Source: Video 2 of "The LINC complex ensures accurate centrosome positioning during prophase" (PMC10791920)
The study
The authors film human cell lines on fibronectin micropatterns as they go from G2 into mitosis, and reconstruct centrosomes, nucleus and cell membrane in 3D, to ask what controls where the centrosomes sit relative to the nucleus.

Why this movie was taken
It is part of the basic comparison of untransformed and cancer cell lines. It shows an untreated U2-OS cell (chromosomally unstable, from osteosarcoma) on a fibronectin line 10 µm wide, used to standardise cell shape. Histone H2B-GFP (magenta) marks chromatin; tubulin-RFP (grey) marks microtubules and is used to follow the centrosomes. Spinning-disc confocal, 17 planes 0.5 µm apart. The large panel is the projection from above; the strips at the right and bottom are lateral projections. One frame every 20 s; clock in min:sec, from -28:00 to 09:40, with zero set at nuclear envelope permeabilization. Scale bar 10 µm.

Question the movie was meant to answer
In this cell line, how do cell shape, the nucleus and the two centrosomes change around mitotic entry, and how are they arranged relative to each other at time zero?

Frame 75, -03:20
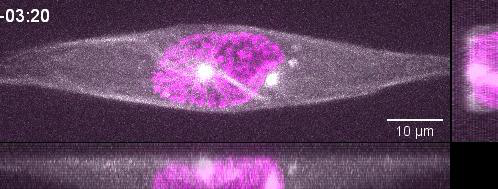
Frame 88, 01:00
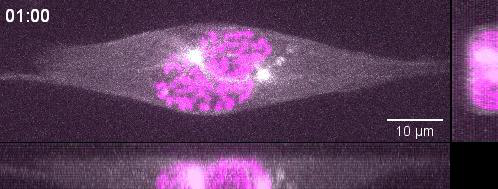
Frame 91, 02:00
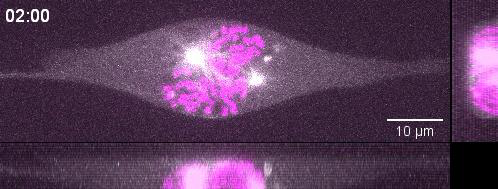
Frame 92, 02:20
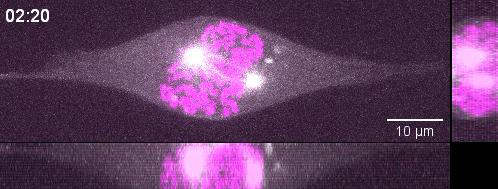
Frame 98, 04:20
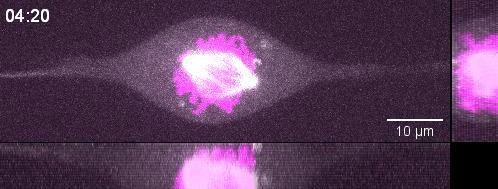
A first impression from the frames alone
The prophase groove may put the future spindle between the chromosomes before the envelope opens. Frames: from about -06:40 the lateral view shows a notch in the chromatin beneath the central centrosome. It deepens into a groove that splits the chromatin into two lobes. The lobes stay on either side of the centrosome axis through envelope opening until 03:00, and chromatin then encircles the spindle by 04:00. Established: many cells gather chromosomes in a ring around the nascent spindle during prometaphase. Inference: by folding the nucleus, the centrosomes may already lie partly within the chromosome mass at time zero, so part of the ring arrangement is made in prophase. This offers a functional role for an unusual nuclear shape and a placement that simple nuclear long-axis or short-axis angles do not describe.

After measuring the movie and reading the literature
Centrosome sinks into nucleus before mitosis begins
In one cancer cell, a spindle pole sinks about 3 micrometres into the nucleus just before the nucleus opens and partly divides the chromosomes into two lobes, but a cell without such a deep groove gathers its chromosomes around the spindle on a similar schedule, so no role for the groove is shown.

The test that the proposed function needs, groove depth against later chromosome arrangement in many U2-OS cells, cannot be run here: there is one U2-OS movie, it ends before a clear metaphase, and the stack cuts off the nucleus. The one usable comparison goes against a requirement.

What is seen in that cell is a real notch. After removing tubulin from the composite, the lateral chromatin outline dips at the central centrosome and follows it over 29 frames (r=0.83). Median depth is about 1 µm until -07:00, 1.3 µm to -03:40, then 3.4 µm. The centrosome ends 2-3 µm below the lobe surface. Clipping is slight in frames 50-74 but 18-32% in the deepest frames.

Three parts of the first reading need narrowing. A shallow dent was there from the start. The deep groove forms after about -03:20. And the lobes do not flank an empty axis: chromatin along the pole line stays near lobe level in projection until +03:00. The dark line seen from above is largely confounded by a bright microtubule bundle. At envelope opening the notch depth depends on threshold.

Does it repeat? A centrosome-centred indentation appears in 2 of 5 other movies: clearly in RPE-1 on a line, and by eye in a DN-KASH cell. The same lateral measure gives only 0.1-0.6 µm in RPE-1 on a coverslip and in the SUN1-depleted cell. Among five other U2-OS stills at opening, some have a notch or waist, but none is as clearly two-lobed. The deep split is therefore 1 of 6 U2-OS cells seen.

The best reading is a centrosome-associated prophase indentation. The cause is inferred: there is no envelope marker and no perturbation of this cell. The source shows it in Fig 1A without comment, and its Discussion proposes centrosome-driven deformation, citing earlier reports.

That one pole lies within the chromatin outline before opening is measured. That this prepares the ring is not. The SUN1-depleted cell, without a deep groove, loses chromatin fill at least as early: 0.62 at +02:00 and 0.46 at +04:00, against 0.71 and 0.55 here. It is a different, perturbed line, so this shows only that a groove is not always needed. My earlier statement that the two reach an identical value depended on clipped pixels and is withdrawn. Itoh et al. link the typical HeLa rosette to a pole axis outside the nucleus, which also speaks against the idea.

What is left is modest: a depth time course in one cell, and embedding depth as a placement variable that angles miss.

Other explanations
1. Fixed nuclear lobe or fold (fixed U2-OS nuclei have lower solidity, Fig S3G): a shallow dent exists from frame 1, which favours this as a seed (0.3), but the position shift with the centrosome and the late deepening speak against it as sole cause (0.05). 2. Display clipping: explains much of the XY line and the centre of the centrosome spot, possibly part of the deepest readings; cannot explain the largely unsaturated notch of frames 50-74 or the low signal outside the centrosome. As whole effect 0.05. 3. Ring made after NEP by microtubule capture: favoured by mid-axis chromatin persisting to +03:00 and by V5; 0.65 as main source of the ring. 4. Condensation or actomyosin folding the nucleus, with the centrosome falling into the fold: not testable here; 0.15.

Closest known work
Nearest for the observation: PMC10791920 (source, opened) - the same cell shown, centrosome-driven deformation proposed. Nearest for the function: PMC5832872 Itoh 2018 (opened) - in HeLa, centrosome position at NEBD decides chromosome arrangement: rosette with centrosomes on one side (86/190), direct entry of chromosomes lying between the poles when on opposite sides (104/190). Same: prophase centrosome position sets later arrangement. Differs: no groove, and the typical rosette is assigned to a pole axis OUTSIDE the nucleus, which speaks against a groove pre-forming it. PMC7262599 Stiff 2020 (opened): U2-OS centrosomes lie under the flat nucleus; no groove in passages read. PMC13258745 (opened, keyword passages only): actomyosin moves peripheral chromosomes after NEBD. Not opened: PMC6634967 (chromosome scatter shrinks after NEBD) and PMC10338514 (prophase inward nuclear fluctuations), abstracts only; Magidson 2011, Beaudouin 2002, Salina 2002, Georgatos 1997, only via the source's citations. Left as new: a depth time course in one cell, and depth as a variable distinct from angle.

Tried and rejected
My first comparison, that V2 and V5 reach an identical solidity of 0.56 at +04:00, did not survive counting clipped pixels differently (0.73 vs 0.55 filled; 0.55 vs 0.46 chromatin only) and is withdrawn. Likewise solidity at NEP does not separate V5 (0.85) from this cell (0.88); absence of a groove in V5 rests on its lateral profile. Notch after frame 91: refocused. yz strip: holes coincide with saturated centrosomes. XY dark line: confounded by clipping. V1 with the lateral measure: blind to side notches (0 µm), so V1 rests on the top view. V3 ring timing: chromatin open crescent to +16:20 with barely separated centrosomes, not a groove control.

